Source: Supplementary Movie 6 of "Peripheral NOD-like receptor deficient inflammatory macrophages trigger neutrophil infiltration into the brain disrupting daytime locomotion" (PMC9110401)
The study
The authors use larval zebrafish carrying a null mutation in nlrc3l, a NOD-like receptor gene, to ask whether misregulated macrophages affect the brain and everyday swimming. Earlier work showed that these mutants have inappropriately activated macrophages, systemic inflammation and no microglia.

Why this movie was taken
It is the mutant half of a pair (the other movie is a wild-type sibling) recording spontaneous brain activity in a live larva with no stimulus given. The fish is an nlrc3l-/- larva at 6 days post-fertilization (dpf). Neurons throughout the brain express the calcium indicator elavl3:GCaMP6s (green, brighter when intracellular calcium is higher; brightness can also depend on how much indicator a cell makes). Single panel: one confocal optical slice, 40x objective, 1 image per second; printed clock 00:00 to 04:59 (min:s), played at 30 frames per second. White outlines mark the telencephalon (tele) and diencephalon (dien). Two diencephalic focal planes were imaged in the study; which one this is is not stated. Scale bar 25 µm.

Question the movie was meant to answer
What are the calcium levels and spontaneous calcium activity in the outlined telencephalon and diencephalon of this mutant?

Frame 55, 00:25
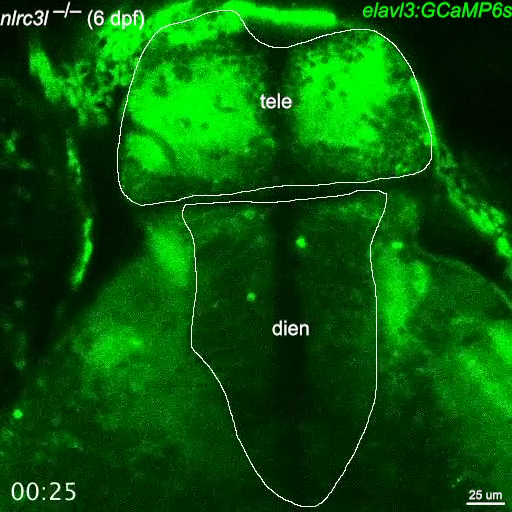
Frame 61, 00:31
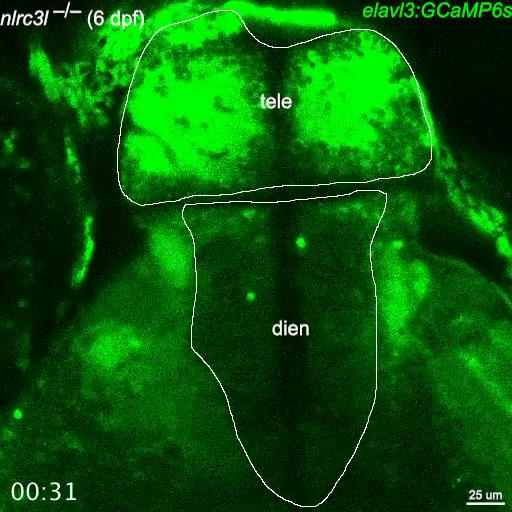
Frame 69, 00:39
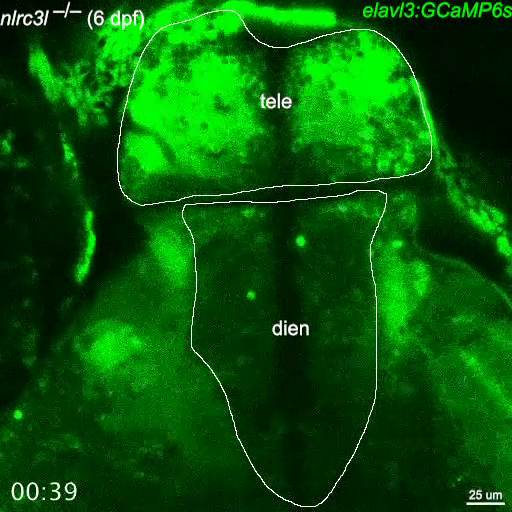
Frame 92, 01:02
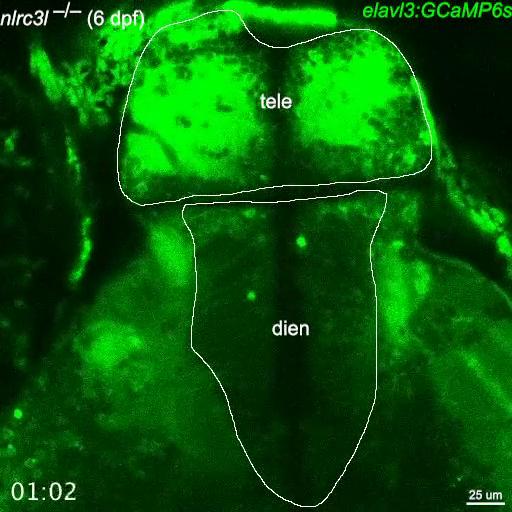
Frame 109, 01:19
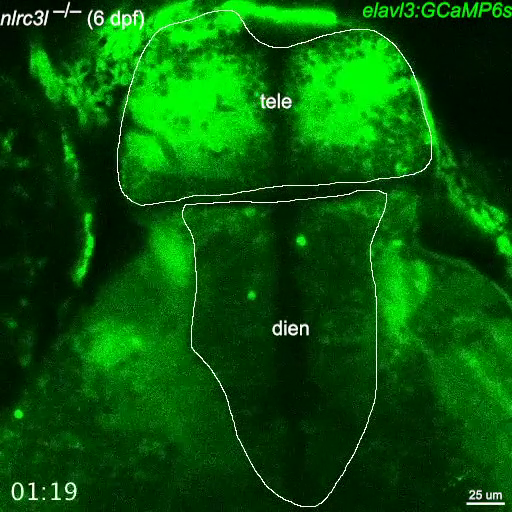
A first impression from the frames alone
Bursts in lateral, probably midbrain, tissue repeatedly come just before or with telencephalic surges. The notes treat the lateral bursts as separate local events, but together their timing suggests an order. Lateral tissue brightens at 00:25 before the telencephalic rise from 00:28, at 02:43 before the rise at 02:44, at 04:04 before the step at 04:06, and at 03:28 and 04:22 with surges. At 04:47 tissue at the caudal-lateral edge of the field is bright, and one second later both lobes show their most abrupt surge. Established: midbrain and forebrain are connected, and widespread brain-state signals can recruit both. Inference: some telencephalic surges may follow activity that begins farther caudally, or both may follow a shared source outside the plane. The matches were picked by eye, both regions are often active, and the 01:47 and 01:52 lateral bursts have no clear matching surge, so chance is a serious alternative.

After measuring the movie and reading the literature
Midbrain bursts: some follow eye flicks, few lead
In this mutant fish larva, bursts beside the diencephalon are real and some come with forebrain surges, but they do not reliably come first, and a separate share of them coincides with quick flicks of the fish's own eye.

The first reader saw bursts beside the diencephalon and thought they repeatedly came just before telencephalic surges.

The bursts are there. A patch on the image-right side jumps from about 93 to 108-122 grey levels eleven times, with calcium-like decay and no tissue displacement. Of the six listed pairings, three have lateral tissue first by 1-3 s, two start in the same frame, and one (04:47) depends on the patch: the caudal edge leads by 3 s, the main patch starts with the surge.

The order does not hold up. Blindly detected bursts do not predict medial telencephalic brightening (p=0.14 each side). Surges share the burst's second more often than chance (3/11 and 2/11), and on one hemisphere they follow rather than precede (3 against 0, p=0.018), but the other hemisphere and most other settings do not agree. At one scan per second, a one-frame lead means little. The same test finds strong coupling in the wild-type sibling, where lateral tissue, diencephalon and telencephalon light up together at 02:00, 02:49 and 04:31. Coupling is therefore not special to the mutant.

I then asked what sets off the lateral bursts. The image-left eye drifts and snaps back 24 times. All eight left lateral bursts fall on the exact frame of a snap (0.6 expected), four of four in each half of the movie, and stable across detectors. On the right, 6 of 11 fall within a second (2.6 expected), but only 2 in the exact frame, and 2 come a frame before. Two thirds of snaps have no left burst. Lateral bursts are thus partly tied to eye movement; whether through vision, a motor command or arousal is untested.

The eye does not explain the forebrain link. Coupling sits in the five right bursts that are not eye-locked (p=0.011 and 0.007 on non-saturated masks; not significant in medial ROIs), and is absent in the five that are. The best remaining account is a shared brain-state, motor or out-of-plane event, as the reader allowed; direct propagation is possible but unsupported.

The source paper counts transients and averages calcium per region; text, Fig. 5 and Supplementary Figs 5, 6 and 8 show no timing between regions and no eye movements. Visual-area to telencephalon coupling around eye movements is known from prey capture. With one fish per genotype, no link to the mutation can be claimed. Deciding tests: eye and tail tracking with fast volumetric imaging in several fish of each genotype.

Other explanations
1. Lateral-to-telencephalon propagation, about 15%. For: 3 later against 0 earlier on the left mask (p=0.018); leads at 00:25 and 04:45. Against: not robust across side, ROI or threshold. With 1 Hz line scanning, a top-to-bottom scan (direction not stated; inference) could give a false 1-frame lead.
2. Chance pairing and weak tests, about 25%. For: medial p=0.14; telencephalon is continually active; many ROI and window tests, uncorrected. Against: same-second coincidence p=0.004-0.021.
3. Eye movement as common cause of the coupling, about 8%. For: lateral and diencephalic tissue are reset-locked; one right medial telencephalic ROI rises 2-4 s after resets (p=0.009-0.014, uncorrected). Against: the other three telencephalic measures do not; left telencephalic surges fall near resets 1/7, right 4/8 (p=0.048); coupling sits in non-eye-locked bursts.
4. Motion or focus artefact, about 2%. Against: no brain displacement, and the left patch closer to the eye is not reset-locked in the same frame (0/3). The reset-triggered map does show edge displacement at the eye rim, near skin and around a dark structure in left telencephalon, so telencephalic reset averages there are not trusted.
Positive controls: the same test finds wild-type lateral-telencephalic coupling (z 3-5) and mutant left lateral-diencephalic coupling (z 4-5).

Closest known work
PMC7561350 (passages opened), nearest: visual-area activity with telencephalon and habenula recruited around eye convergences, and a Granger link from tectal neurons to telencephalon stronger in prey-experienced fish. Same: midbrain/forebrain coupling in larvae and tectal activity around eye movements. Different: prey capture, convergent eye movements, no immune mutant.
PMC8260785 (passages opened): spontaneous saccades in agarose-held larvae in the dark; successive saccades share direction 23% of the time; midbrain-registered cells excluded. Here the resets are nearly all one way.
PMC10667368 (passages opened): swim-locked calcium in tectal neuropil and excitation by abrupt whole-field motion; not eye flicks.
PMC5050213 and PMC2717804 (abstracts only): spontaneous saccades with drift in the dark; nystagmus in belladonna mutants.
Left as new: only this instance, reset-locked lateral bursts in one nlrc3l mutant larva, and that its telencephalic coupling sits in the bursts that are not eye-locked.

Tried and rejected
Eye flicks as the shared cause of the coupling: held in my first draft at 65%, now rejected by the split test. Ordering by derivative cross-correlation: lag 0 to +3 s at only 0.17-0.25. Caudal edge as leader: 4 bursts, telencephalon p=0.14-0.23. An earlier matching test with a hand-added burst at t=80 gave stronger p values and was dropped for the blind 11. Motion artefact. The eye analysis was started after seeing eye-rim displacement in a check, so it is post hoc; lateral ROIs and bursts were fixed before it.

